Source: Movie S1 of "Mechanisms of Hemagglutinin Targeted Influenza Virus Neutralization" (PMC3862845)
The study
The authors use live-cell imaging, single-particle fusion assays, Western blots and electron microscopy to ask how human antibodies against influenza hemagglutinin (HA) interfere with the virus. Some antibodies bind the HA head, others the HA stem.

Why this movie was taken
It follows virus and a stem-binding antibody together on live MDCK (canine kidney) cells. A/Aichi/2/68-X31 (H3N2) virus labelled with the lipophilic dye R18 (red) was pre-incubated for 1 h with CR8020 antibody labelled with AF647 (green), then added to cells for 15 min; neuraminidase was then applied to remove non-internalized virus. Red and green overlap appears yellow. Nuclei are blue (Hoechst), microtubules white (TubulinTracker). Single merged panel, 40X objective, about 27 min past incubation. Methods give 4 frames/s, alternating two channels, over 3-5 min; playback timing and scale for this file are not given. Because channels alternate, fast particles can show red and green artificially separated in adjacent frames.

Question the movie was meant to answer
Where are the virus and antibody signals in live cells, how do they move, and how do they relate to each other and to the microtubules?

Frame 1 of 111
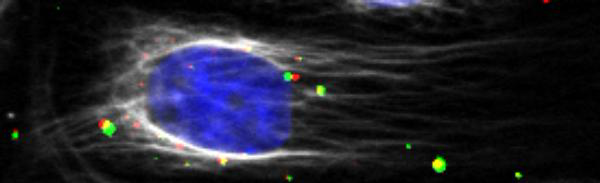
This MDCK cell has been given influenza virus already coated with CR8020, an antibody against the HA stem. Normally HA binds sialic acid on the cell surface, the virion is endocytosed, and dynein hauls the endosome along microtubules toward the nucleus; in other work, acidification on this route triggers HA to refold and fuse the membranes. A stem antibody leaves the receptor-binding head exposed, so it should permit uptake but block that refolding. The movie asks whether antibody and virus enter and travel together.

About 27 minutes after incubation, the microtubules form a dense cage around the nucleus, with long, nearly parallel bundles running out one side and a looser mesh on the other. Several R18 virus spots carry CR8020, near the nucleus and out among the bundles, so antibody stays with virus on the cell. Neuraminidase treatment makes these probably internalized, and the largest may be endosomes holding several virions or antibody-linked clumps. Some spots show virus and antibody side by side, including a pair at the nuclear edge; alternating channels could split a moving complex this way. Faint virus-only spots near the nucleus may be poorly coated virions or dye transferred to endosomal membranes. One frame cannot show transport.

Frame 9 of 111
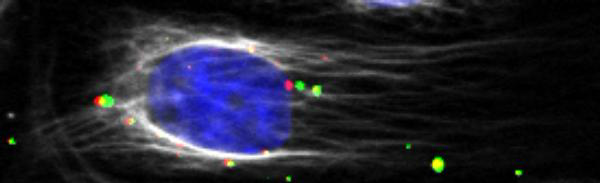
Virus and CR8020 are moving as one cargo, which supports the earlier suspicion that the split pair at the nuclear edge is a single complex. Its virus and antibody signals swap sides, then coincide and separate repeatedly, as expected if a fast particle is caught at different positions by the alternating channels; after the first and last wide splits, CR8020 next appears close to where R18 had just been. It darts back and forth, briefly merging with its steadier neighbour, rather than heading steadily inward. That looks like an endosome pulled by opposing motors, probably dynein and kinesin, though tethered jiggling is possible.

On the other side of the nucleus, the large complex moves quickly, then nearly stops, and its two signals largely overlap once it slows. R18 then steps ahead again as it begins a short outward move. Its path skirts the nucleus and crosses the visible bundles, so it may follow a dim microtubule or switch tracks. Large complexes among the parallel bundles barely move, so not all cargo is in transport. Beside the nucleus, faint R18 spots draw together and antibody signal appears with them, either through endosome merging or another particle entering focus.

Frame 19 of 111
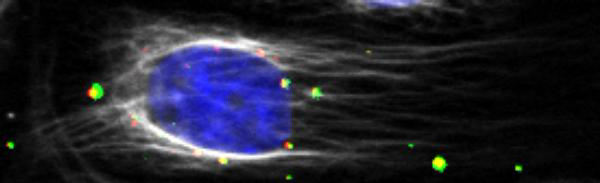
The cell is moving some antibody-coated virus along its microtubules, and now outward as well as inward. A small R18 spot runs away from the nucleus along one of the upper parallel bundles, in two quick advances separated by near-pauses. This start-stop run fits motor-driven endosome transport, probably by kinesin if plus ends point outward, as is usual. CR8020 overlaps it by the end, so it probably carries antibody despite often looking virus-only. Another virus-antibody complex creeps steadily around the nuclear margin, leaving the dense bundle beneath it.

The complex at the nuclear edge drops back to the nucleus, pauses, edges outward and returns. Its signals largely overlap while it pauses and during the slow outward move; they part clearly only as it turns back, with R18 already on the nuclear side and CR8020 following, again supporting one cargo. The large complex opposite drifts slowly sideways, its signals separating once more only at the end, perhaps as it speeds up. In the faint perinuclear cluster, antibody separates from R18 and fades, then weakly returns, which weakens the idea of a lasting endosome merger. The large complex among the bundles remains nearly still.

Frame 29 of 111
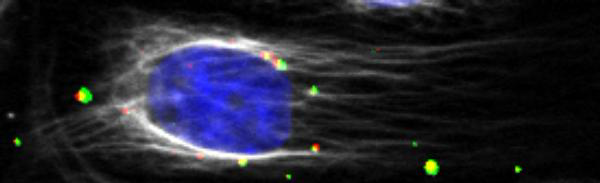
The cell now carries several virus-antibody complexes in different directions, and the long-shuttling complex at the nuclear edge breaks out of its local oscillation. After hovering, it jumps along the nuclear rim, slips back slightly, then settles beside faint R18 spots. It may be approaching other endosomes there, but contact alone does not show fusion. At the opposite corner of this edge, another complex first backs toward the nucleus, then runs outward along the dense lower bundle, a reversal that fits opposing dynein and kinesin.

The large complex across the nucleus moves out, back and out again. Its R18 leads CR8020 as the last outward move begins, supporting the channel-delay explanation for split signals rather than antibody release. A rim complex creeps along the lower bundle, then slows. The small spot on the upper bundle mostly pauses, its recurring antibody signal supporting joint carriage. Even the large complex among the bundles drifts slightly nucleusward, so it is not fully immobile.

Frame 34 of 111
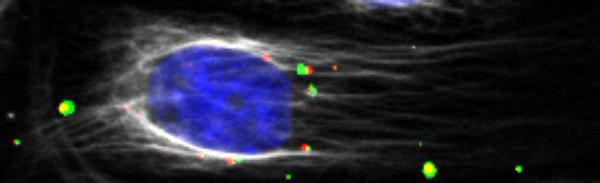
The cell now sends cargo away from the upper nuclear rim, so the crowding seen there was at least partly transient contact. A small R18 spot leaves first, runs quickly outward on or near one of the parallel bundles, then stops. The larger virus-antibody complex creeps, then jumps after it, while another R18 spot stays at the rim. Both departures are probably kinesin-driven.

The small spot on the upper bundle makes another outward run and slows; its signals coincide once it pauses, further evidence that it carries antibody. The lower-bundle complex stalls, then reverses toward the nucleus, and the complex on the lower rim also moves along its bundle. In these two, and in the jump from the upper rim, R18 leads CR8020 whichever way the cargo goes. That favours an imaging delay over antibody shedding.

The large complex across the nucleus moves outward, then wavers with little net progress, perhaps tethered or between opposing motors.

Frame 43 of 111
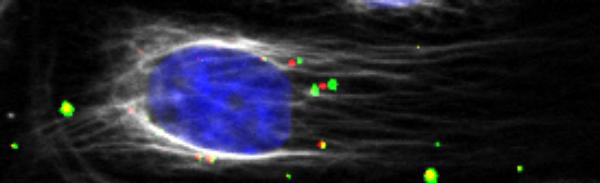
The cell keeps reversing its virus-antibody cargo, so the departure from the upper nuclear rim was not a committed outward run. The complex that left creeps out, returns to the rim with R18 leading, and pauses there with R18 and CR8020 overlapping. A large complex, probably the same one, then runs out beside its steadier neighbour, leaving a smaller pair at the rim. CR8020 now lies farther out, so R18 did not always lead outward unless the complex has just turned back.

The large complex across the nucleus makes the clearest reversals: outward, back past its start, then home, with R18 shifting to the leading side at each turn. Dynein and kinesin alternating on one endosome would explain this. The lower-bundle complex resumes outward in two steps around a pause, while the lower-rim complex creeps along the rim toward other R18 spots.

A faint CR8020-only spot accelerates outward among the parallel bundles; it may carry dimly labelled virus or antibody alone.

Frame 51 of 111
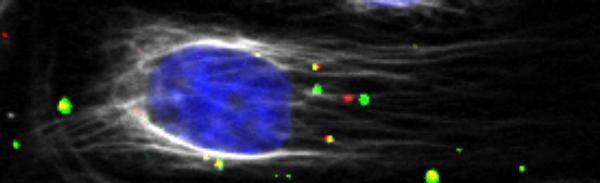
The cell keeps returning cargo toward the nucleus and sending it out again, and these turns settle the point left open last time. The two complexes whose CR8020 lay ahead of R18 were turning back: in each, CR8020 next slips nucleusward to meet R18. R18 seems to show the later position, so the separation again looks like imaging delay.

The upper-rim complex then jumps outward and almost stops. The large complex touches its steadier neighbour, runs out with R18 leading, and pauses with the signals overlapped. It then reaches farther, ending with CR8020 well ahead, so it may be turning inward again. Contact with the neighbour did not become lasting fusion.

The lower-bundle complex advances and slips back, while the large complex across the nucleus makes a smaller outward-and-back excursion. Alternating kinesin and dynein probably drive both.

The CR8020-only spot travels outward in steps, then stalls, suggesting transported cargo; R18 remains undetected even when it pauses, so channel delay alone does not explain its absence.

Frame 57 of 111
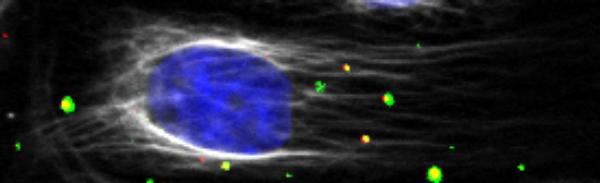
The cell now commits three virus-antibody complexes to longer outward runs. The upper-rim complex jumps away from the nucleus, then almost stops. The lower-bundle complex runs out along or near a fine microtubule, then halts. In both, R18 leads CR8020 during the rush and they overlap at the stop, again fitting imaging delay and antibody retained on virus.

The large complex does turn inward as suspected, CR8020 slipping back to meet R18, but the reversal is brief. It lingers, then runs outward with R18 leading, and slows as the signals overlap. Kinesin probably wins after a short contest with dynein, taking virus away from the nucleus.

Its neighbour stays behind, its CR8020 becoming dim and patchy. Since other complexes stay bright, general bleaching is unlikely; it may be leaving focus, though antibody loss is possible.

The CR8020-only spot ends its stall by creeping nucleusward, so it too can reverse.

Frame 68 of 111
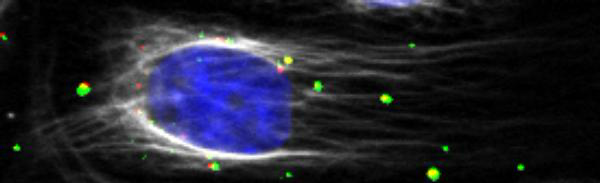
The cell now pulls much of its virus-antibody cargo back toward the nucleus, so the earlier outward runs were not lasting commitments. The upper-rim and lower-bundle complexes first pause, then rush inward almost together, R18 leading CR8020. Dynein probably drives these runs; the lower complex cuts obliquely across visible bundles, perhaps switching tracks. It does not stay with the large complex's old neighbour but passes it: its CR8020 is drawn out as a streak from the neighbour toward the rim while a second R18 spot already lies there, and the neighbour's own R18 does not rise. The two returning complexes meet at the rim. Judging by brightness, the lower one probably becomes the complex that stops there with its signals overlapping, and the dimmer upper one the R18-rich spot beside it.

The neighbour's CR8020 recovers as a compact spot just before that. In the same instant small antibody spots brighten across the cell and the large complexes look smaller, so the plane was refocused and its earlier patchiness need not mean antibody loss.

The large complex across the nucleus mostly holds still, then jumps nucleusward, R18 leading. The lower-rim complex edges along its bundle, dips away from it, then returns. The large complex among the bundles stays put.

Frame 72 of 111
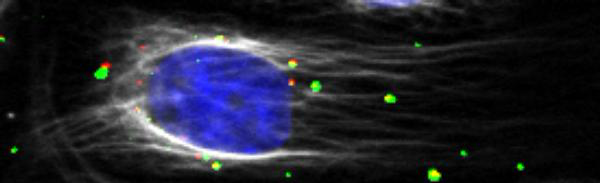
The cell moves its large virus-antibody complex across the nucleus in a stop-and-go inward run. It takes one short step nucleusward, then pauses with R18 and CR8020 mostly overlapping. It then rushes obliquely toward the microtubule mesh, its signals almost fully separated and R18 ahead. Separation returning only with speed again favours imaging delay over antibody release. Dynein is the likely driver, though the path has a strong sideways component and no clear track beneath it.

The bright complex that stopped at the upper rim lingers, its signals repeatedly overlapping, while the small R18-rich spot beside it slides along the nuclear edge and stops, its CR8020 weak and intermittent. The two separate, so their contact was not stable fusion. The lower-rim complex edges one way and back.

Other cargo moves outward: a CR8020-only spot, probably the one followed earlier, advances in steps with a slight slip back, and the small upper-bundle spot takes one step then holds. The old neighbour stays put.

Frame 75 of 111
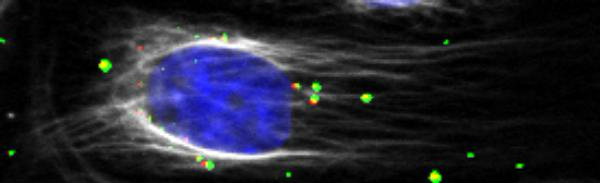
The cell sends cargo in opposing directions at once, and its complexes pass close by without lasting merger. The upper-rim complex leaves the nuclear edge obliquely, R18 leading. It touches the old neighbour, then lies on its other side with R18 still ahead. The neighbour, showing both labels, hardly moves, so this looks like a pass-by rather than endosome fusion. The path crosses the bundles, suggesting a track switch or unseen filament.

Farther out, the large complex rushes nucleusward along a visible central microtubule, probably by dynein. Its R18 is smeared ahead of CR8020 at peak speed, and the two overlap as it slows. Across the nucleus, the inward rush has ended: CR8020 arrives where R18 already lay, then both stay together, strong support for imaging delay.

The small upper-bundle spot accelerates outward, now showing only CR8020, so its R18 may be too faint to detect. The lower-rim complex finally steps back along its bundle, R18 first.

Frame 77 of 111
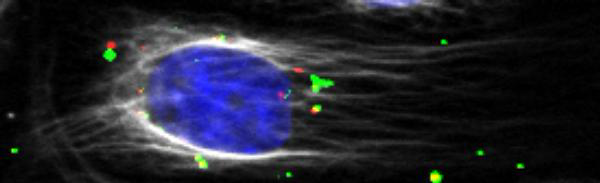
The cell drives its large outlying complex into a second inward burst after only a brief slowdown, probably by dynein. R18 first pulls ahead of CR8020, then reaches the upper nuclear rim beside the dense bundle, while CR8020 trails as a streak touching the old neighbour. The branched antibody patch is therefore probably two cargoes overlapping, the neighbour and the trailing image of the mover, rather than fusion or antibody spilling out. If so, CR8020 should rejoin R18 when it stops.

The R18-rich spot at the nuclear edge slides over or under the nucleus, with faint CR8020 behind; overlap in projection does not show nuclear entry. Across the nucleus, the large complex barely moves, then darts around the nuclear side, R18 first. The lower-rim complex finishes its step with its signals overlapping, then holds, and the complex that passed the neighbour only creeps away.

The CR8020-only spot keeps moving outward but slows, while the upper-bundle spot stalls and slips slightly nucleusward.

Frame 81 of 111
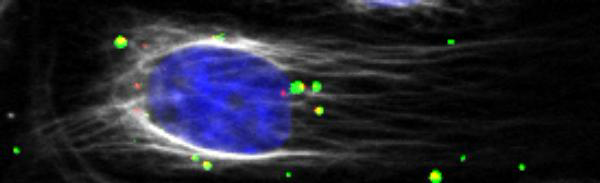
The cell completes the large complex's inward run, confirming that its antibody was trailing by imaging delay. CR8020 leaves the old neighbour and catches up with R18 at the upper nuclear rim; the neighbour is again a compact, separate spot, so they had not fused. The complex then turns down the nuclear edge, R18 leading, and slows beside the R18-rich spot. R18 finally shifts outward, hinting at another turn. Dynein probably brought it in; its edgewise path may follow perinuclear microtubules.

The complex that passed the neighbour darts back toward it, then retreats and settles with its signals overlapping. Across the nucleus, CR8020 of the large complex catches up with R18; the complex slips back a little, then jumps nucleusward, R18 first, and also regains overlap. In both, antibody stays with virus through reversals.

The paired spots at the lower rim part slightly, suggesting two adjacent cargoes. An outlying CR8020-only spot hesitates, then rushes nucleusward, while the upper-bundle spot resumes outward travel.

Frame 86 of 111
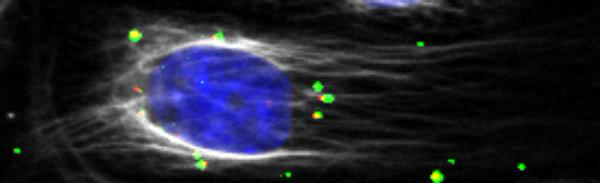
The cell turns its large virus-antibody complex outward again, as the outward shift of R18 suggested. The complex leaves the nuclear edge and overlaps the old neighbour, then slips around it sideways and outward. R18 leads each leg and CR8020 rejoins it at the stop. The neighbour stays put as a separate compact spot, so this was another pass-by without fusion. Kinesin probably began the run, and the sideways step suggests a track switch near the neighbour. R18 ends on the nuclear side, hinting at yet another reversal.

The small upper-bundle spot hesitates, then runs quickly nucleusward along its bundle and stalls, probably as dynein takes over. Its streaked CR8020 fits the fast phase. The lower CR8020-only spot also slows after its inward rush. Across the nucleus, the large complex creeps, then jumps along the upper mesh toward the nucleus, R18 first.

The R18-rich spot holds, then shifts farther across the nucleus and dims, probably leaving focus; dye dilution by fusion is not shown.

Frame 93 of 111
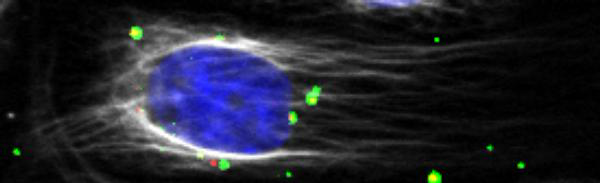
The cell reverses the large virus-antibody complex as its R18 position suggested, but the turn yields only a short inward step. The complex then sits against the old neighbour with its signals largely overlapping; late on, both shift slightly while touching. This contact is longer than the earlier pass-bys, so tethering or early fusion is possible, but two lobes remain.

The complex that had settled nearby suddenly rushes to the nuclear edge, probably by dynein. R18 reaches well ahead, then CR8020 catches up, so antibody again stays with virus.

A lower-rim complex jumps, then creeps along the dense bundle away from its faint companion, confirming two cargoes. R18 finally lies behind it, hinting at reversal.

The outlying CR8020-only spot waits, runs outward and stalls; the upper-bundle spot also resumes outward travel, both probably kinesin-driven. Across the nucleus, the large complex holds. The R18-rich spot over the nucleus disappears, still best explained by focus.

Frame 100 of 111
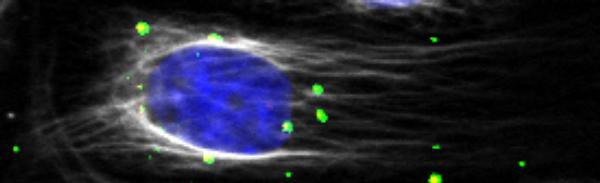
The cell separates the large complex from its old neighbour, so their long contact was not stable fusion. The complex steps outward, pauses, returns to touch the neighbour, then jumps off sideways, leaving two compact antibody-bearing spots. Before the return R18 lies on the nuclear side and CR8020 then catches up, as imaging delay predicts. Repeated short excursions suggest opposing motors, or a loose tether that lets go.

The complex at the nuclear edge slides a short way along it, R18 first, then parks with its signals overlapping. The R18-rich spot reappears faintly over the nucleus near where it was last seen, then weakens again, so it had left focus rather than lost its dye. The lower-rim complex reverses as its R18 predicted: CR8020 drops back to its companion, parts slightly, then returns.

An outlying CR8020-only spot drifts outward, then runs nucleusward with increasing speed. The upper-bundle spot steps outward, holds, then slips back; dynein probably drives both inward moves. Across the nucleus, the large complex makes one nucleusward jump and holds. Along the dense upper rim, small virus-antibody spots separate and then gather, though focus changes could contribute.

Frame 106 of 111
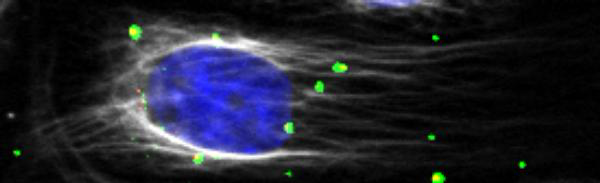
The cell turns its large complex back toward the nucleus, as its R18 position suggested, then sends it outward past the old neighbour. The complex reaches the neighbour's flank and pauses with R18 and CR8020 overlapping. It then bolts: R18 appears alone beyond the neighbour while CR8020 still touches it, and the two reunite near an upper bundle. This brief, complete separation followed by reunion is strong evidence for imaging delay and antibody retained on virus. The neighbour remains separate, so again there was no lasting fusion. After a short hold, R18 leads outward along that bundle, probably by kinesin after a track switch.

Across the nucleus, the other large complex takes one quick step outward through the mesh, R18 first, then parks. The lower-rim complex barely moves before stepping along its bundle, away from the parallel bundles. The outlying CR8020-only spot ends its inward run, pauses and slips partly back outward, while the upper-bundle spot dips nucleusward and recovers, fitting opposing motors. The complex at the nuclear edge stays parked.

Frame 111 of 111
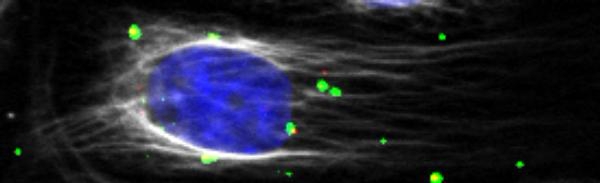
The cell turns the large complex inward again, then outward within moments, and the movie ends with antibody and virus still travelling together. After a pause with overlapping signals, R18 drops toward the old neighbour and reaches its nuclear side, while CR8020 trails as a streak touching it. R18 then flips to the outward side as the antibody signals merge, and two compact CR8020 spots part, so once more there is no stable fusion. Faint R18 ends near the upper bundle, away from both spots; imaging delay probably explains this, but no later frame shows a reunion.

The outlying CR8020-only spot rushes nucleusward, probably by dynein, then stalls. The lower-rim complex reverses toward the parallel bundles, while the upper-bundle spot steps outward and holds. At the nuclear edge the parked complex ends with R18 displaced outward, suggesting departure. The large complexes across the nucleus and among the bundles stay put.

Throughout, CR8020 did not prevent transport; whether it blocked fusion cannot be judged here.

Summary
The MDCK cell carries virus and bound CR8020 together as one cargo, probably inside endosomes moved by opposing motors. Times are frame numbers, because the playback interval is not given. At frame 1, about 27 minutes after incubation, complexes lie near the nucleus and among the microtubule bundles. Through frames 9–29 some shuttle locally, then break into runs along the nuclear rim or the bundles. Around frame 57 three complexes run outward; by frame 68 two have rushed back, one passing close by the steady neighbour without joining it. From frames 72 to 81 a large complex returns to the nuclear edge in bursts, then turns outward by frame 86. From there to frame 111 it repeatedly touches and leaves its neighbour without stable fusion. The complex among the bundles only drifts, and some small outlying complexes hardly move. Kinesin probably drives the outward moves and dynein the inward ones, if microtubule plus ends point outward; endosomes carrying influenza virus are known to move both ways with a net drift inward [PMC5079570]. The outcome here is mostly back-and-forth travel, with no general delivery to the nucleus.

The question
The movie answers this partly. Virus and antibody lie around the nucleus and among the bundles, and the larger complexes keep both labels through runs, pauses and reversals. R18 and CR8020 separate during fast movement and reunite at stops (frames 34, 57, 75–81, 106). In the large complex across the nucleus, separation beyond a small fixed channel offset is about five times greater in fast steps than in slow ones. This favours imaging delay over antibody release. In companion movies with a non-binding antibody, R18 spots show no antibody signal, so antibody follows virus only when it binds. Runs along visible bundles (frames 19, 34, 75, 86) support microtubule transport, but other paths cross them obliquely. The microtubule and nuclear images are single stills repeated throughout, so track use and position over the nucleus are approximate. The movie does not prove internalization or identify the motors. R18-labelled virus of this strain fused after about 10 minutes on average in MDCK cells [PMC5079570], but moving R18 spots also persist in the companion movies with non-binding antibody, so their survival here does not show that CR8020 blocked fusion.

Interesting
1. Some CR8020-only spots move in both directions (frames 43–51, 100–111). They are more likely virus with undetectable R18 than free antibody: the upper-bundle spot began with both labels and became CR8020-only, and non-binding antibody gave no such spots. I am confident that they move, moderately so about their contents. A second, stable viral label would test this.

2. R18 falls across the field while CR8020 does not: its visible area drops by about two-thirds from frame 1 to 111. A motionless complex loses at least two-thirds of its R18 smoothly, and R18 also fades in the three companion movies checked. Photobleaching is likeliest; fusion would often brighten R18 first. A focus correction near frame 65 also brightens small CR8020 spots, so antibody gains there are not biological. Traces in fixed cells, and with bafilomycin to block acidification, would separate dye loss from fusion.

3. A large complex, probably the same one, repeatedly meets its neighbour (frames 7–8, 43–46, 77–111). This could be chance, a shared microtubule crossing or transient tethering. Repeated contact is clear, tethering uncertain. Fast 3D imaging with endosome markers, plus nocodazole or dynein inhibition, would test it.

